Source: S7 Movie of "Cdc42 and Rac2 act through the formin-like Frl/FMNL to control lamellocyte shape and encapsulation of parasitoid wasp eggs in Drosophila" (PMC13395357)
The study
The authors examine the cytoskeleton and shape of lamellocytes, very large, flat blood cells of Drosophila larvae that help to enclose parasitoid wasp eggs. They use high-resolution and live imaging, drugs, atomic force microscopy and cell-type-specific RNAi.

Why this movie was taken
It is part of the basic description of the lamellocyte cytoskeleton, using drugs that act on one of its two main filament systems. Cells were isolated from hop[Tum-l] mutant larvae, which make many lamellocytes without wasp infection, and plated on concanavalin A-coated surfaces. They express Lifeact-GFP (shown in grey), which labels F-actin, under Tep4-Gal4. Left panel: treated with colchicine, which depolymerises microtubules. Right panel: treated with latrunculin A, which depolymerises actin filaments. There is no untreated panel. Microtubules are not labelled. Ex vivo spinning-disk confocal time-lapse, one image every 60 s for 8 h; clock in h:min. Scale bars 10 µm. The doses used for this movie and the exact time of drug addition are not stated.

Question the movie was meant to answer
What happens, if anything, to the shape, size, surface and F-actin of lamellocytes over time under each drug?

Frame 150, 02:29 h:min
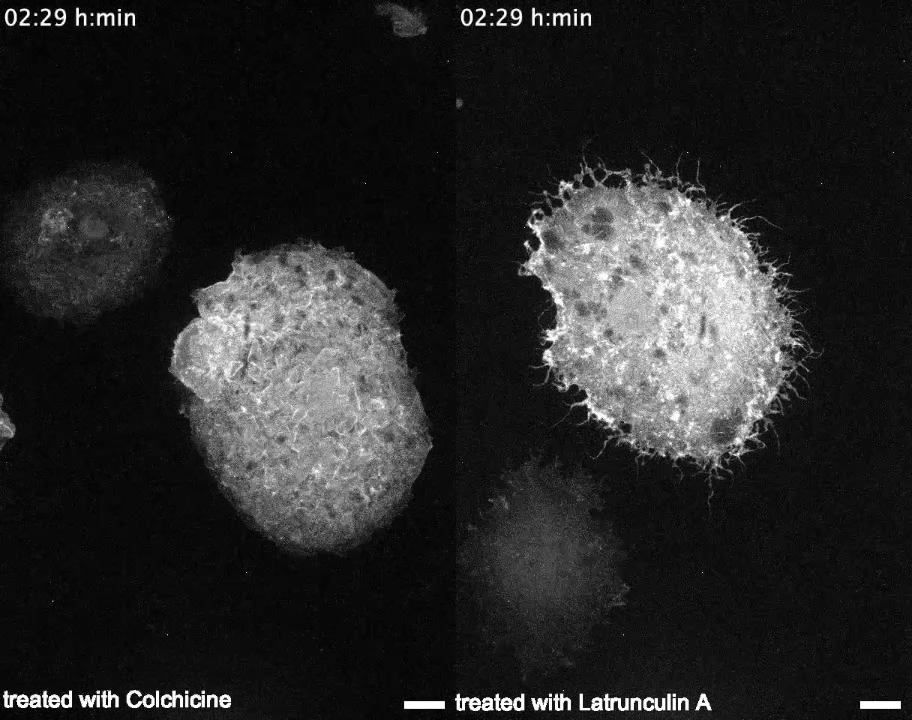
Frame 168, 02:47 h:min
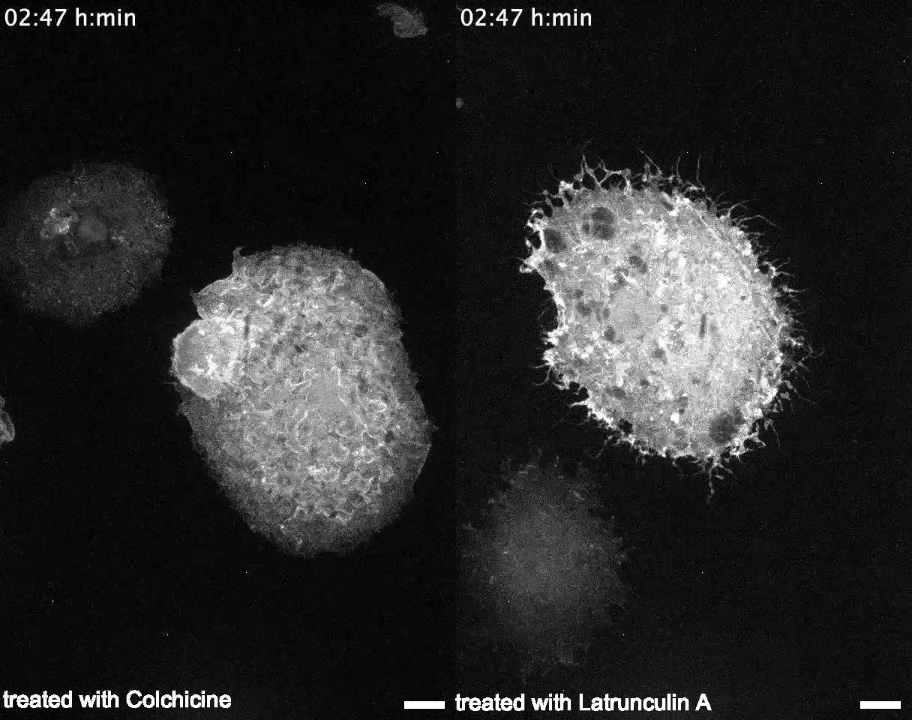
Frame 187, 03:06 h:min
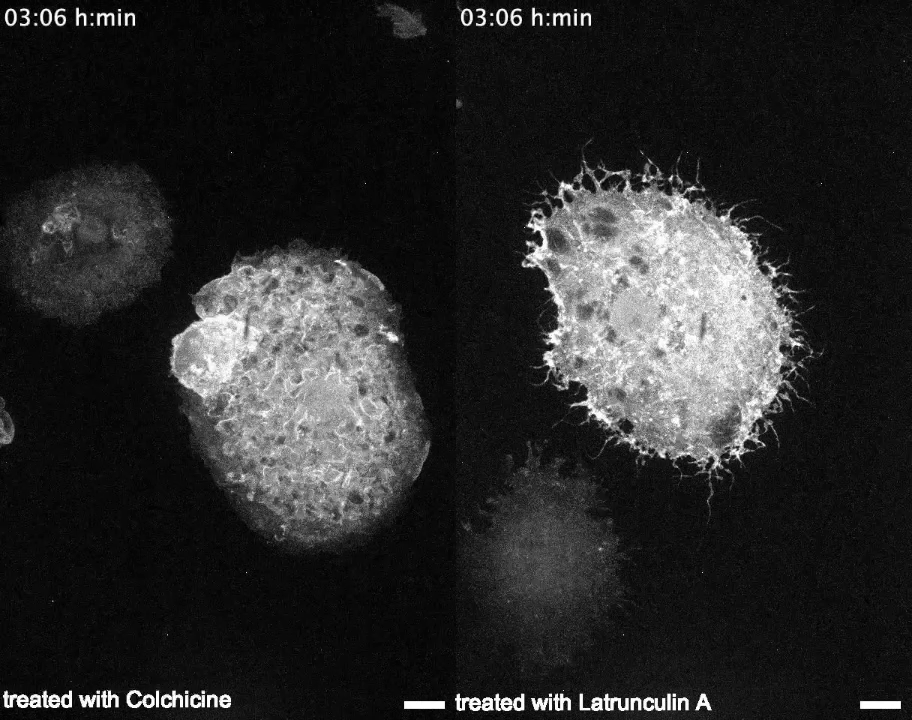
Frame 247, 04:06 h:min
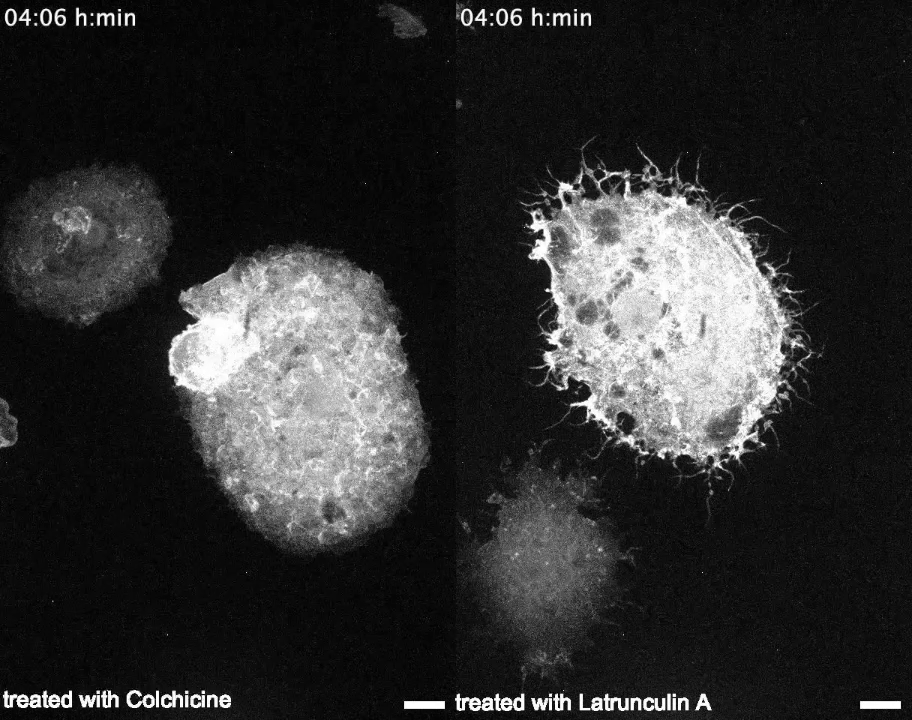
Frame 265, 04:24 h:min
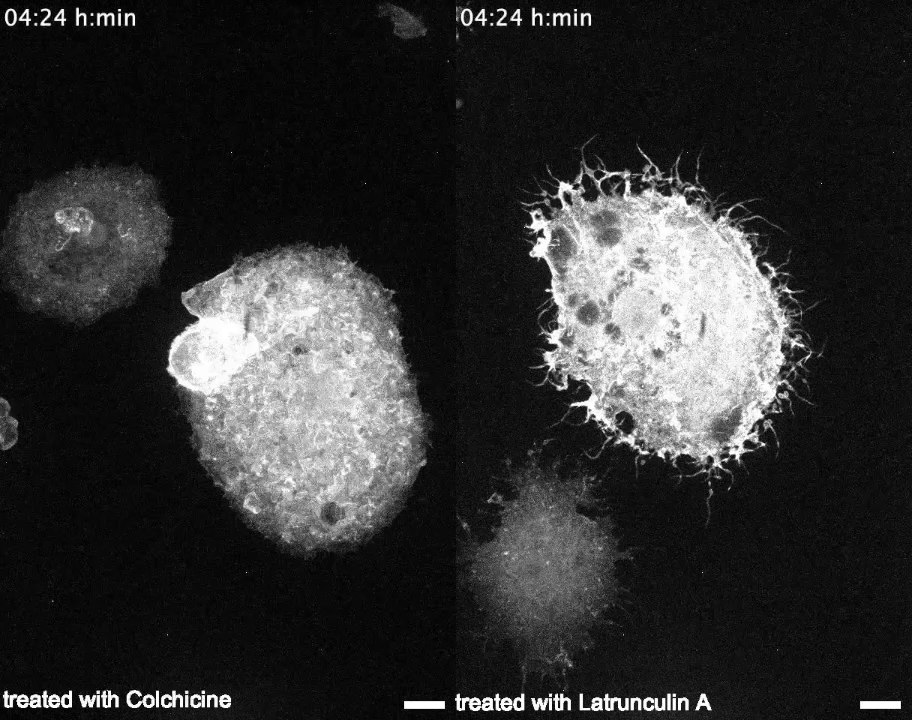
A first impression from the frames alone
F-actin-containing fibres lengthen and one branches during latrunculin treatment. Seen: fibre tips extend beyond the initial visible margin, several creep outward by 1-2 µm in later hours, and one gains a side branch after 06:20. Cell-body withdrawal exposes retraction fibres but cannot advance their tips. Known: latrunculin sequesters monomers but does not equally inhibit all assembly, and formin- or Ena-driven filopodia can be relatively resistant at partial doses. Inference: residual filopodial assembly, or membrane tubes later filled by actin. Rising reporter can reveal dim tips, so cause is uncertain.

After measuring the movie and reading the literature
Cell-edge threads keep lengthening under an actin drug
In one fly immune cell kept in an actin-dissolving drug, many of the thin threads around the cell edge really do creep outward by a micrometre or two over hours, a response already known in kind from other cells, and the cause was not tested.

What cannot be tested comes first: there is no microtubule or membrane marker, and no LatA in the paper's other opened movies, so the cause of this behaviour is not shown.

Lamellocytes are huge, flat fly blood cells that wrap parasitoid eggs. In this movie one sits in latrunculin A and grows a fringe of thin Lifeact-positive threads. The first reader proposed that the threads lengthen and that one branches.

The lengthening is seen. The recording invites error: the reporter brightens, the cell saturates, and brightness jumps near frames 271-282. I placed each tip at half its own shaft brightness and let software pick threads in the earlier image, so growers were not favoured. From about frame 295 to 460, 21 of 27 threads of this one cell advanced more than 0.5 um and none retracted; the median was 1.75 um, about 0.6 um/h. Dimming the late image left 18 of 27, and dimming alone produced false advance in 3 of 27. Before the brightness jump the effect is weaker, 12 of 27. A stricter rule that looks straight ahead found 16 of 36 advancing and 3 retracting, so some threads stand still and the exact fraction depends on method. The branch is one thread and starts before 06:20.

The second cell in the drug panel is mixed: 3 of 7 automatically measured threads advanced and 4 stood still; by hand two grew and one shortened by the rule. Comparable fringes are absent from colchicine cells, untreated cells over the same 8 h and S1 lamellocytes. One film per drug is not a statistical test.

On mechanism, the paper says latrunculin cells form filamentous extensions rich in microtubules, citing this movie, and Fig 2G shows tubulin along with phalloidin in them. Loss of Frl, Rac2 or Cdc42 also gives spiky cells, arguing against that formin pathway being needed, though not against other formins or Ena. In print, B16F1 cells in low latrunculin B form branched thin processes with leftover actin and microtubules, and S2 cells grow processes when actin is impaired. Lifeact also binds unpolymerised actin.

I favour slow outgrowth of adherent, microtubule-containing processes, at about 0.55, by inference. Residual actin assembly and pre-formed empty tubes remain open; a few tips did carry partial signal ahead. LatA plus colchicine with a membrane marker would decide. What is left as new is the slow kinetics in one cell; the response itself is known.

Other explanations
1. Residual formin/Ena filopodial assembly at a partial dose, about 0.2. For: phalloidin in Fig 2G protrusions; PMC2682576 finds long protrusions need actin inside and all retract at 2 uM LatB. Against: knockdown of frl, rac2 or cdc42 itself makes spiky cells (Fig 3H-J), though Dia, DAAM and Ena are not tested; about 0.6 um/h is far below usual filopodia (established knowledge).
2. Membrane tubes present in advance and filled later, about 0.12. For: no membrane marker; a fully empty tube would be invisible; some tips show partial signal ahead (bottom, R245). Against: other tip segments at background for hours; most actin-free filopodia in PMC2682576 come from actin withdrawal. Not excluded.
3. Brightening or focus only, about 0.08. For: brightening, saturation, frame-280 step; the strict test gives only 16 of 36. Against: null 3 of 27 versus 21 of 27 (18 of 27 dimmed), no retractions.
4. Pure retraction fibres, about 0.05. Withdrawal occurs at the notch and neighbour but cannot advance tips.

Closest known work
Nearest opened: PMC2682576 (passages): low LatB gives B16F1 cells an arborised shape with multiple branched thin processes holding remaining actin, microtubules and intermediate filaments; at 2 uM all retract. Differs: cell type, 30 min fixed assay, no tip kinetics.
PMC13395357 (source, passages): same cells, drug and extensions; no kinetics.
PMC4739764 (passages): S2 cells form processes when actin is impaired by CytoD or LatB. Same principle in fly cells; differs in cell and measured process.
PMC4467435 (search abstract only, not opened): microtentacles form when microtubule force overcomes the actin cortex; detached tumour cells.
PMC7717565 (passages): Lifeact's G-actin affinity can mask F-actin staining.
PMC7021487 (passages): S2 sliding assay uses cytoD; little overlap.
Left as new: about 0.6 um/h tip advance for hours in one lamellocyte, and one late branch.

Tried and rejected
Plain kymograph tips: false jumps from hot pixels, a crossing thread and the frame-285 step. Fixed-threshold envelope: depends on brightness, and the colchicine box probably takes in a neighbour or glow. Hand-picked threads kept only as examples because selection favours growers; T690 dropped for a hot pixel. Automatic straight-line test kept as a conservative contrary result. Neighbour traces n2-n4 rejected by null or missing values; n6 not rejected, reported as against. Inward-moving dim gaps in TR2 and T712 could hint at inward flow, which would favour actin assembly at tips, but lateral swing was not controlled. Searches for latrunculin-resistant filopodia and lamellocytes with latrunculin gave no closer title.

